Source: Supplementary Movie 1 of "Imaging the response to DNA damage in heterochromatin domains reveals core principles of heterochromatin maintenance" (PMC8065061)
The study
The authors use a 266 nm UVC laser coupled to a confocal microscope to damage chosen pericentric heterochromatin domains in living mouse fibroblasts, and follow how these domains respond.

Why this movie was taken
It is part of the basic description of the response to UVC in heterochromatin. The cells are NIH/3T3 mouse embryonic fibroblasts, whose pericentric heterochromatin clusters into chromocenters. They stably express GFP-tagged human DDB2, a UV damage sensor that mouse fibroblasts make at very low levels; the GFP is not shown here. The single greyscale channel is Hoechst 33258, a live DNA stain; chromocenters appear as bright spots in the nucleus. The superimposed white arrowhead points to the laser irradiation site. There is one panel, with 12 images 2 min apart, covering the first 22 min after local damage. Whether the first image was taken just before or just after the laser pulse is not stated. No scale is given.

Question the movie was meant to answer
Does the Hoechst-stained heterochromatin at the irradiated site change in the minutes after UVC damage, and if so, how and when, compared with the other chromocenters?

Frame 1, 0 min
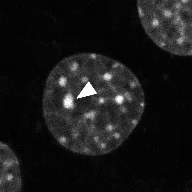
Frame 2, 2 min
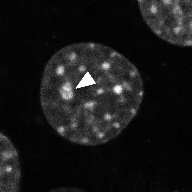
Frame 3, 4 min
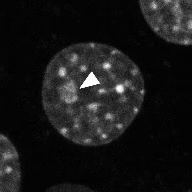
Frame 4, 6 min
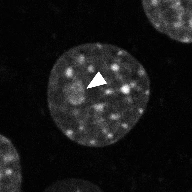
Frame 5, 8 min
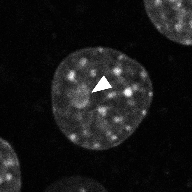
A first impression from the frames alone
Damaged satellite DNA opens several-fold in density but stays a single cohesive body at a new plateau. Frames: the domain roughly doubles in area by 6 min, then keeps nearly the same extent to 22 min at about 1.75 times the euchromatin level, without scattering or recompacting. Inference: compaction and cohesion look separable. Damage removes tight packing, while links between fibres, or a separate condensed-like phase, keep the satellite DNA together and set a size limit. A purely diffusive dispersal would be expected to keep spreading. The identity of the links cannot be read from this channel.

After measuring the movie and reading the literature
Damaged heterochromatin swells fast but stays one body
In the one nucleus filmed closely, a UV-hit dense DNA cluster swelled about four- to fivefold in area within minutes and stayed a single visible patch, a swelling the paper already plots, along with a further rise by 30 min.

Mouse chromocenters are clusters of satellite DNA from several chromosomes. The claim is that a UVC-hit chromocenter doubles in area by 6 min, then holds one size and density, so that packing and cohesion are separable. The tests this needs (3D over time, linker depletion, mixing, dose) cannot be run on these movies.

The swelling is real: 2 of 2 filmed domains expand and stay one visible patch. In the closely sampled nucleus, the fitted area goes from 96 px to 385 px at nominal 6 min and 479 px at 10 min, while the two control chromocenters fitted do not grow. That is four- to fivefold, not twofold; lower figures come from masks that trim the faint margin. The second nucleus shows only about 2.3-fold.

A size plateau is possible but weak. Ellipse area is roughly flat from frame 4, ending at 3.5-fold, but another edge fit drifts upward. Density is not constant: the ratio to euchromatin falls from 2.15 to 1.87 and a surrounding band brightens. This fade is not shown to be specific, since two of three undamaged chromocenters lose as much normalised excess while the nucleus contracts by about 12%. Excess Hoechst is roughly conserved at first in one fit but halves in a tighter mask. The first frame is near saturation.

The paper covers the core result. Figure 1b shows this nucleus and plots mean area rising to about 4.5, a shoulder, then about 6 at 30 min, so in the population any plateau is at most a pause. Satellite FISH shows one enlarged patch at 1 h, with 3D volumes up about 2.5-fold, which supports cohesion better than this movie does. The figure labels what look like movie frames 2, 3 and 12 as 30 sec, 1 min and 20 min, so the even 2-min clock is doubtful (matched by eye). Fig. 2 and Supplementary Fig. 2 were not viewed as images.

The simplest reading, inferred, is a tethered polymer swelling after DDB2-driven loss of compaction. Continuous satellite arrays cannot scatter like free molecules, so ruling out free diffusion does not imply special linkers. The irradiated volume, put at 2% of the nucleus, may also limit size. The nearest other work found a bounded expanded state in activator-decondensed chromocenters and read chromocenters as collapsed globules, with size independent of HP1. A distinct condensed phase stays untested. The finding mainly restates the published result, with a size correction and a timing caveat.

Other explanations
1. Added cross-links (for example HMGA1 or HP1) or a condensed phase hold the domain and set its size: 15%. For: margin without significant broadening; H3K9me3 kept. Against: untested here; the paper states HP1 alpha does not control compaction; PMC7163299 finds chromocenter size independent of HP1 and no separated liquid HP1 pool.
2. Size set mainly by the laser-damaged volume: 12%. For: spot put at 2% of nuclear volume, and the patch covers 4-6% of the nuclear section, same order. Against: spot shape unknown, dose not varied, so untested.
3. No true plateau; a pause in growth or slow mixing: 15%. For: population curve (n=12-45) holds near 4-4.8 from roughly 8 to 20 min, then about 6 at 30 min; Movie 2 still growing between 8 and 30 min; sector radius rises. Against: ellipse area here does not grow after 10 min.
4. Focus, nuclear contraction or arrow masking: 3% for the swelling, which is confined to the hit domain among those fitted. Much more likely for the late fade: nuclear area falls 12%, euchromatin brightens, and 2 of 3 undamaged chromocenters lose as much normalised excess.

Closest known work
Nearest: PMC8065061 (source, passages and Fig. 1, Supplementary Figs 3 and 4 opened): same nucleus, same expansion, larger data set, FISH patch at 1 h. Left as new: only the explicit cohesion argument, the size correction to the first reader, the continuing loss of contrast (not shown to be specific) and the clock conflict.
PMC7163299 (passages opened): dCas9-VPR at major satellites raises satellite area steeply, then plateaus with activator level; chromocenters read as collapsed polymer globules, size independent of HP1. Differs: activator not UV, dose plateau not time plateau, fixed cells.
PMC6949026 (passages opened): laser damage gives local decompaction in mouse chromocenters without large-scale movement. Differs: more local, tied to DNA synthesis.
PMC9616805 (passages opened): Cas9 breaks in mouse satellite; VPR decompacts chromocenters until DAPI-dense regions disappear. Differs: breaks, no UV kinetics.
PMC12276361 (passages opened): decondensation near microirradiated lesions with recovery of dynamics by ten minutes. Differs: ADP-ribosylation-dependent, not chromocenters; the source finds no effect of PARP inhibition.
PMC12913851 (not opened, abstract): Hoechst tracking at live UV-laser sites in HeLa.

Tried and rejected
Gaussian fits with loose masks: contaminated by neighbours and arrow, volumes scattered 8.6k-34k, discarded. Watershed half-maximum area: underestimates the swollen domain because it trims the margin, kept as a lower bound. First bootstrap ellipse fit returned no output; rerun lighter. Landmark residuals between frames 2 and 3 did not show whether the gap was 30 s or 2 min. Figure pixels were not available to scripts, so frame matching is by eye. Movie 2's control-area column drifts with its threshold and was not used. The late fade as a damage-specific effect: withdrawn, since 2 of 3 undamaged chromocenters fade similarly.

